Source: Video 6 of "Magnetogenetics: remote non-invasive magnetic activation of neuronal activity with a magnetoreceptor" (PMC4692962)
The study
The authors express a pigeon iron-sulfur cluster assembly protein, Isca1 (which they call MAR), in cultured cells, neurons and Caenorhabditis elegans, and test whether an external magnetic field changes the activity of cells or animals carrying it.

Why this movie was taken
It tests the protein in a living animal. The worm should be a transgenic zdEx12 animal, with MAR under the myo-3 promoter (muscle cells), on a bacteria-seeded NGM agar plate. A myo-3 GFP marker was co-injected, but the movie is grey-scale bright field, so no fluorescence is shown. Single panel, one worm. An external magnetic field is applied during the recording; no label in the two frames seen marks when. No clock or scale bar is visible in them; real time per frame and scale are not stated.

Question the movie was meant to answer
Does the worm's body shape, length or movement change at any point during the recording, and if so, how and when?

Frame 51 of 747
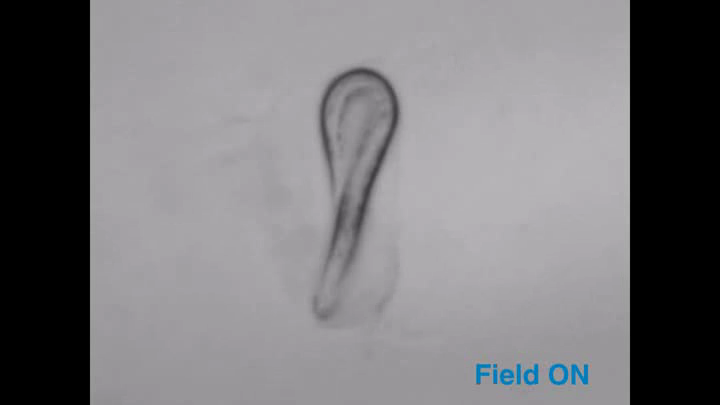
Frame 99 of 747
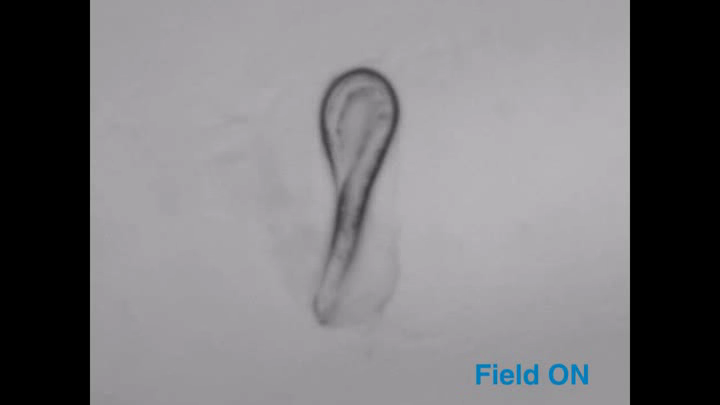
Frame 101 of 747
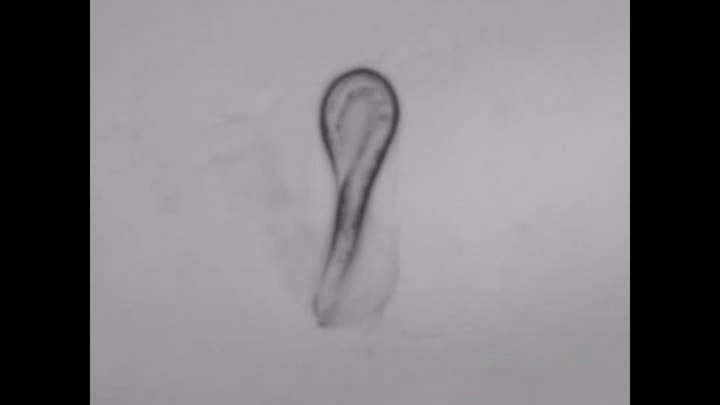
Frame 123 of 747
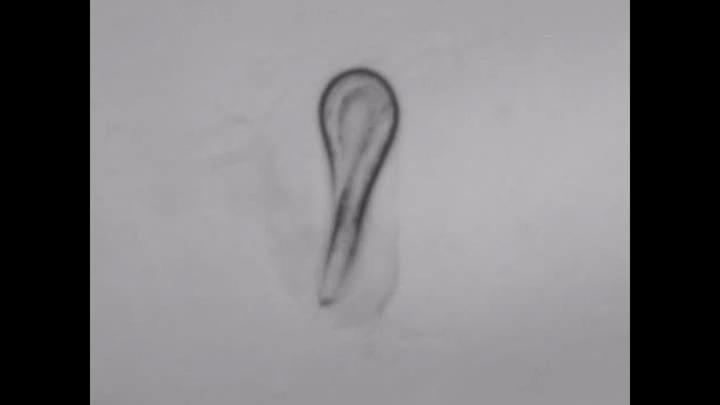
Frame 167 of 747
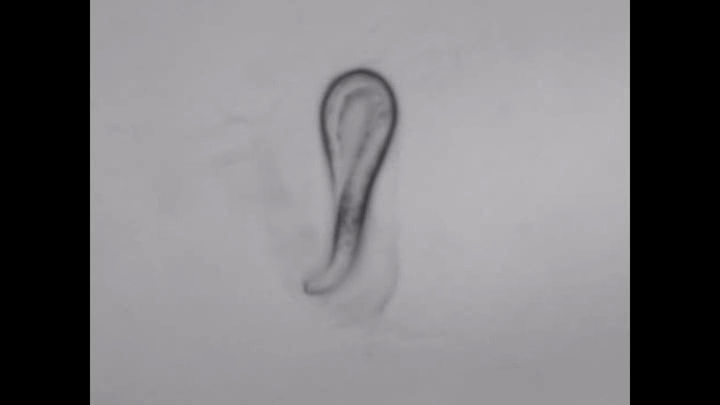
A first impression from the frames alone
The second and third pulses come at the same phase of the worm's cycle, so only the first pulse separates field from clock. Seen in the labels and the notes' timings: the hidden limb moves about 46, 32 and 31 frames after the three onsets. The last two delays are equal within sampling error. Put another way, pulses two and three both start about 230 frames after the previous sequence began, or 0.88 of a cycle. This qualifies the earlier conclusion that the delay keeps drifting, because that rests mainly on the first cycle. Inference: the pulses may have been given at nearly the worm's own period by chance, the operator may have reacted to the worm, or the field may have begun to entrain the rhythm. The movie cannot choose among these, although a fixed internal clock is the simplest.

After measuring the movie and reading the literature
Magnet "responses" keep the worm's own time
In one worm, three of three two-step contractions came 261 frames apart although the magnet pulses were about 276 and then 264 frames apart; the sequence looks like the normal defecation cycle, but no cycle without a pulse was filmed, so this is not proved.

Tests that would decide the cause cannot be run: no cycle was filmed without a pulse, and there is no sham or N2 movie. What follows concerns one worm, three pulses and three sequences.

The worm lies folded, one limb crossing under the other. In 3 of 3 sequences the hidden limb is pulled in and the visible end then retracts. The visible end is blunt and rounded, like a head. The reader claimed that pulses two and three come at the same phase of this cycle and that only pulse one separates field from clock.

The timing is confirmed. The label comes on at frames 50, 326 and 590 (each +/-1). The hidden limb starts at 98.1, 359.3 and 620.6: delays 48, 33 and 31 frames, phases 0.87 and 0.88 for pulses two and three. Two changes are needed. The delay probably still shrinks from pulse two to three (2.8 frames for the limb, 4.2 for the second step), near the sampling limit. And pulse one, extrapolated, is at 0.82, so all three pulses sit within 7% of a cycle and the movie has little power.

The likeliest explanation is the defecation motor program, a posterior then an anterior contraction every 45-60 s. Limb intervals are 261.2 and 261.2 frames against pulse intervals of about 276 and 264; a jittered response gives such equal intervals 3-6% of the time, in a test chosen after the fact. Real time is inferred from Fig. 5c (about 5 frames/s, period about 52 s).

Against it: Fig. 5c shows one sharp dip in 24 transgenic worms and none in 20 N2 worms, which a free-running cycle does not predict. The gap between steps, 0.10 of the period, is slightly long; the second-step intervals are 263.0 and 259.8; every pulse was followed by a sequence. Entrainment remains possible, since other stimuli reset the cycle.

Three phases this close arise by chance 1.4% of the time, so pulses were scheduled, cued or selected. One other movie has pulses 278 frames apart, mildly favouring a schedule. Body length in the two other worm movies could not test the cycle.

The passages read in the paper mention neither defecation nor pulse timing, and the supplement on worms shows expression only. Fig. 5b labels a contracted posture 'Field ON' that by eye resembles frames after the label has gone. Later work doubts the method, but no paper found gives this explanation. Randomised, sham and pulse-free recordings would settle it.

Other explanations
1. Field-triggered contraction with variable latency (about 10%). For: 3 of 3 pulses are followed by one sequence; Fig. 5c. Against: latency must vary by 17 frames in just the way that equalises the intervals; simulated chance of intervals agreeing within 1.5 frames is 3-6%. That test was chosen after seeing the data and uses two intervals. Retraction starts about 20, 4 and 0 frames after label-off, so no fixed off-response either.
2. DMP entrained or reset by field or handling (about 10%). For: touch, vibration and blue light reset the cycle; pulses 2 and 3 share a phase. Against: the 276-frame pulse interval did not lengthen the cycle. Two intervals cannot exclude weak entrainment.
3. Why the pulses share a phase, given a clock: regular schedule, operator cueing on the worm, or choice of clip. Three random phases fall within 0.067 of a cycle 1.4% of the time. For a schedule: MOESM12 has onsets 278 frames apart (59, 337), one interval, and only if frame rates match. For cueing: behaviour changes 8-10 s before the posterior contraction. Not decidable without records.
4. Label or compression artefact (about 2%): the movements are far larger than the noise; the label frames may still not be true field times.

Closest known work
Nearest: PMC4657007 (opened): DMP as paired posterior/anterior body-length troughs, 60 s period, 4.5 s gap, reset by touch, vibration and light. Same two-step sequence; no magnet, no MAR.
PMC9120479 (opened): about 45 s cycle, anterior about 2.5 s after posterior contraction; no magnet.
PMC2409367 (opened): control mean 46.4 s, CV 5.5%; regular rhythm. A CV of 5.5% means that two intervals this equal are better than typical.
PMC5470037 (opened): names this paper's worm work, calls its claims improbable and reports failed reproduction; no defecation in the passages read.
PMC5352684 (opened): no MagR calcium response in cells. PMC6240619 (opened): reply by authors citing behaviour, no worm timing found. PMC5016093 (opened): physical limits, no worm timing.
PMC5898909 and PMC9985618 (abstract openings only): failed replications of a native magnetic sense, a different assay.
LEFT AS NEW: the timing comparison in this one movie and the suggestion that DMP is the confound; not found in 7 searches of the openly licensed literature.

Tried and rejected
Whole-frame differences were dominated by the 12-frame compression jump and were replaced by 12-frame-lag differences and edge positions. Threshold tip tracking failed for the faint tip in frames 1-119, so the right-limb fall times the second step. Fixed latency from label-on or label-off: rejected. Exact equality of the last two delays: only barely excluded by the label bounds. Body length in MOESM12/13: measured, not usable because of posture and tail masking. Colour-label detection is meaningless in MOESM10.

